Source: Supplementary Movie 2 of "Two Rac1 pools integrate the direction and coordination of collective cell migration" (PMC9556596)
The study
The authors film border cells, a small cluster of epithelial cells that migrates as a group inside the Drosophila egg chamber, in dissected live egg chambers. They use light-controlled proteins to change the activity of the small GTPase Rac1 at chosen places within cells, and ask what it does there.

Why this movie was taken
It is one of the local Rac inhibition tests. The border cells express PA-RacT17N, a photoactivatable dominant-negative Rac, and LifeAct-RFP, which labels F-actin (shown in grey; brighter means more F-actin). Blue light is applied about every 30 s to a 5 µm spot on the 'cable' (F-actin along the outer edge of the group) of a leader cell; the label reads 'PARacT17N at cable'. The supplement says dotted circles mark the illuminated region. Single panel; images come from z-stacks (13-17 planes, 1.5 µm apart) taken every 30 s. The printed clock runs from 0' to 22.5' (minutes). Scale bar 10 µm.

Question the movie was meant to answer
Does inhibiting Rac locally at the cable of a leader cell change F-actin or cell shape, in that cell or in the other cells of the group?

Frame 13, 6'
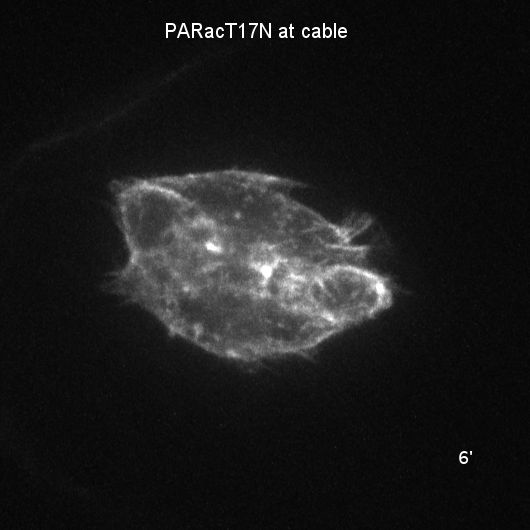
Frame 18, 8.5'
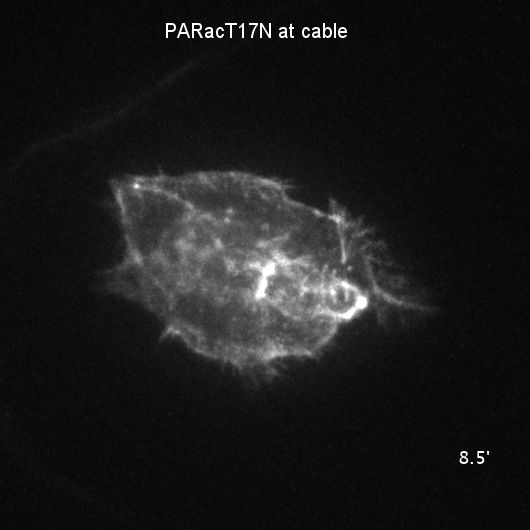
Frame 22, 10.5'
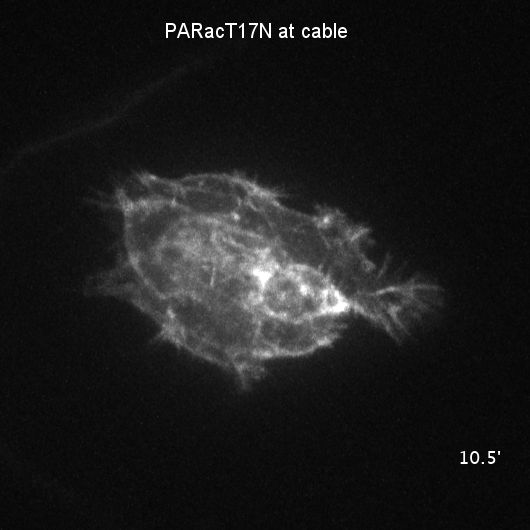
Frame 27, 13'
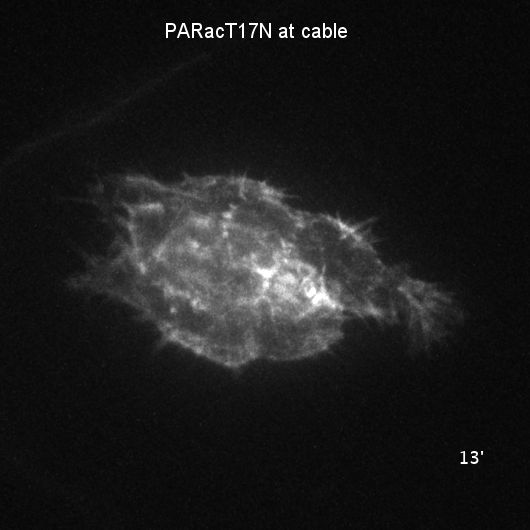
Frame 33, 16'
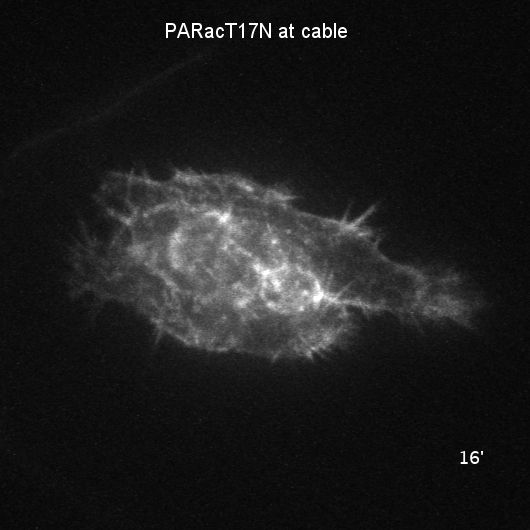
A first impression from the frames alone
The takeover ends with side spikes lost and straight flanks gained, as if the follower rebuilds a leader's polarity. Seen: this follower is multidirectionally spiky from about 4.5', overtakes the old tip near 7', and keeps spikes on its outer flank through 19'. At 20.5-22.5' that flank becomes smoother and straighter and protrusion narrows to the far tip. Its opposite margin runs as a straight F-actin line back to the old leader's tip, visible in parts from 13'. Inference: restraint of lateral protrusion, and perhaps a cable, is re-established within the new leader, possibly anchored on the contracted cell's tip. If so, hand-over is a release phase followed by re-confinement rather than just extra protrusion.

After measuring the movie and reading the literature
New front cell smooths its sides while elongating
In one movie, after the original front cell shrinks, what appears to be its neighbour pushes forward with spikes on several sides and then becomes a straighter, tip-directed protrusion, but no test here can say whether active restraint, simple stretching, or the light spot possibly lying across that flank caused it.

First, what is missing. The claim that a follower "rebuilds a leader's polarity" needs myosin, tension or Rac activity in that cell, a known light position, and repeats. None is available: there is one hand-over, in one cell, in one movie, and none in the three other movies opened.

What is seen. The original front cell shrinks while its neighbour appears to take the front: spikes fan out from the upper cell from 4.5', and by 8.5' its sheet has passed the old tip. In a projection this ownership is likely, not proven. The new front protrusion then straightens. With spikes removed, its upper edge's departure from a line falls from 1.16 to 0.35 µm and its lower margin's from 0.55 to 0.22 µm, in the same direction at three of three thresholds; the upper change begins near 16', earlier than reported. Upper spikes drop from 4.9 to 2.6 per frame while front spikes persist. So side spikes are about halved rather than lost. Bleaching or duplicated frames do not explain this.

What went against the reading. Spike loss is not even along the flank: density falls from 0.56 to 0.14 in the stretch crossing the mapped light spot, but is little changed further back and in front; at the loosest threshold even this trend disappears, as does lower-margin spike loss. Edge F-actin brightens in another cell too. From 19' the protrusion lengthens while its area falls, as stretching would give. The paper reports myosin falling in all cells by 15 min, and its myosin-depleted groups still have long, largely straight-sided protrusions.

Explanations. The end shape is that of an ordinary leader, as in the wild-type movie, so settling into leader shape is my first choice (45%, inference). Stretching (25%) overlaps with it. The light spot itself (25%) is a serious rival: Fig. 3a draws it at 0' where the new cell later grows, and inhibiting Rac at a protrusion removes protrusions. Methods do not say whether it was moved. The unlit lower margin also straightens, so light on the upper flank is unlikely to be the whole cause.

Place in print. The paper shows the end frame and scores whole groups, without following this cell. Restriction of long protrusions to the border-cell leader is known (PMC6718686). Only the order of events in one cell is left as new.

Deciding test: repeat with light kept on the old leader, or off once the neighbour passes, imaging myosin and Rac, and cut the flank lines with a laser.

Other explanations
1. Passive stretching and thinning, about 25%. For: length rises while projected area falls, both flanks straighten, needle-like tip; Movie 3's rear protrusion thins straight before shortening. Against: straightening starts about 16', while area still rose; edge lines brighten. Overlaps with the best explanation.
2. Direct effect of the blue-light spot, about 25%. Fig. 3a draws the spot at 0'. Mapped by three landmarks it lies near (382,252), radius 24 px; the new cell grows into it by 6.5' and its upper flank later crosses it. Spike density inside falls 1.24, 0.89, 0.71, 0.56, 0.14 over five successive periods (threshold 22) and 1.54 to 0.06 (threshold 30); shifting the circle by 10 px in four directions keeps the fall, while stretches further back (x 285-325) and in front show no such fall. The paper finds Rac inhibition aimed at a protrusion removes protrusions. Against: no such trend at threshold 16 (0.45, 0.81, 0.79, 0.73, 0.46); the unlit lower margin also straightens; Methods do not say whether the spot was moved; only its 0' position is drawn.
3. Rolling or focus shift, about 5%. For: step and bright internal line at frames 41-43. Against: gradual onset; other cells' spikes still resolved.

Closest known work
Nearest opened: PMC6718686 (passages): Misshapen/Moesin restrict long protrusions to the border-cell leader; control groups have one long front protrusion plus short side protrusions in non-leaders, with contractile forces at protrusion bases. Same: restraint of side protrusions. Differs: genetic loss, no time course within a replacement leader. Left as new: only the order of events (spiky, then straight-sided) in one cell.
PMC9556596 (source, opened): same group and end state, described as cable-to-protrusion exchange and loosening.
Abstract openings only: PMC5382290 (running and rotating modes in border cells); PMC4900667 (membrane tension prevents secondary fronts in neutrophils); PMC13279283 (Rac protrusion activates Rho at the opposite side through tension).

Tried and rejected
Bleaching, saturation, duplicated frames and gross drift rejected as causes. Global loss of spikes rejected: front spikes persist, lower cell gains them. Complete loss of side spikes rejected: about halved. Even loss along the whole upper flank rejected: mainly the mapped-spot stretch. Sudden onset at 20.5' rejected: straightening from about 16'. Robust lower-margin spike loss rejected: absent at threshold 16. Edge brightening as specific evidence of a cable rejected: another cell's edge also brightens. Front fan sprouting from the old leader considered: filaments run from the upper cell over the old tip and a dark gap separates them at 8.5', but a projection cannot fully exclude it. Raw spike-pixel counts in the spot were replaced by counts per outline pixel because the outline inside changes.

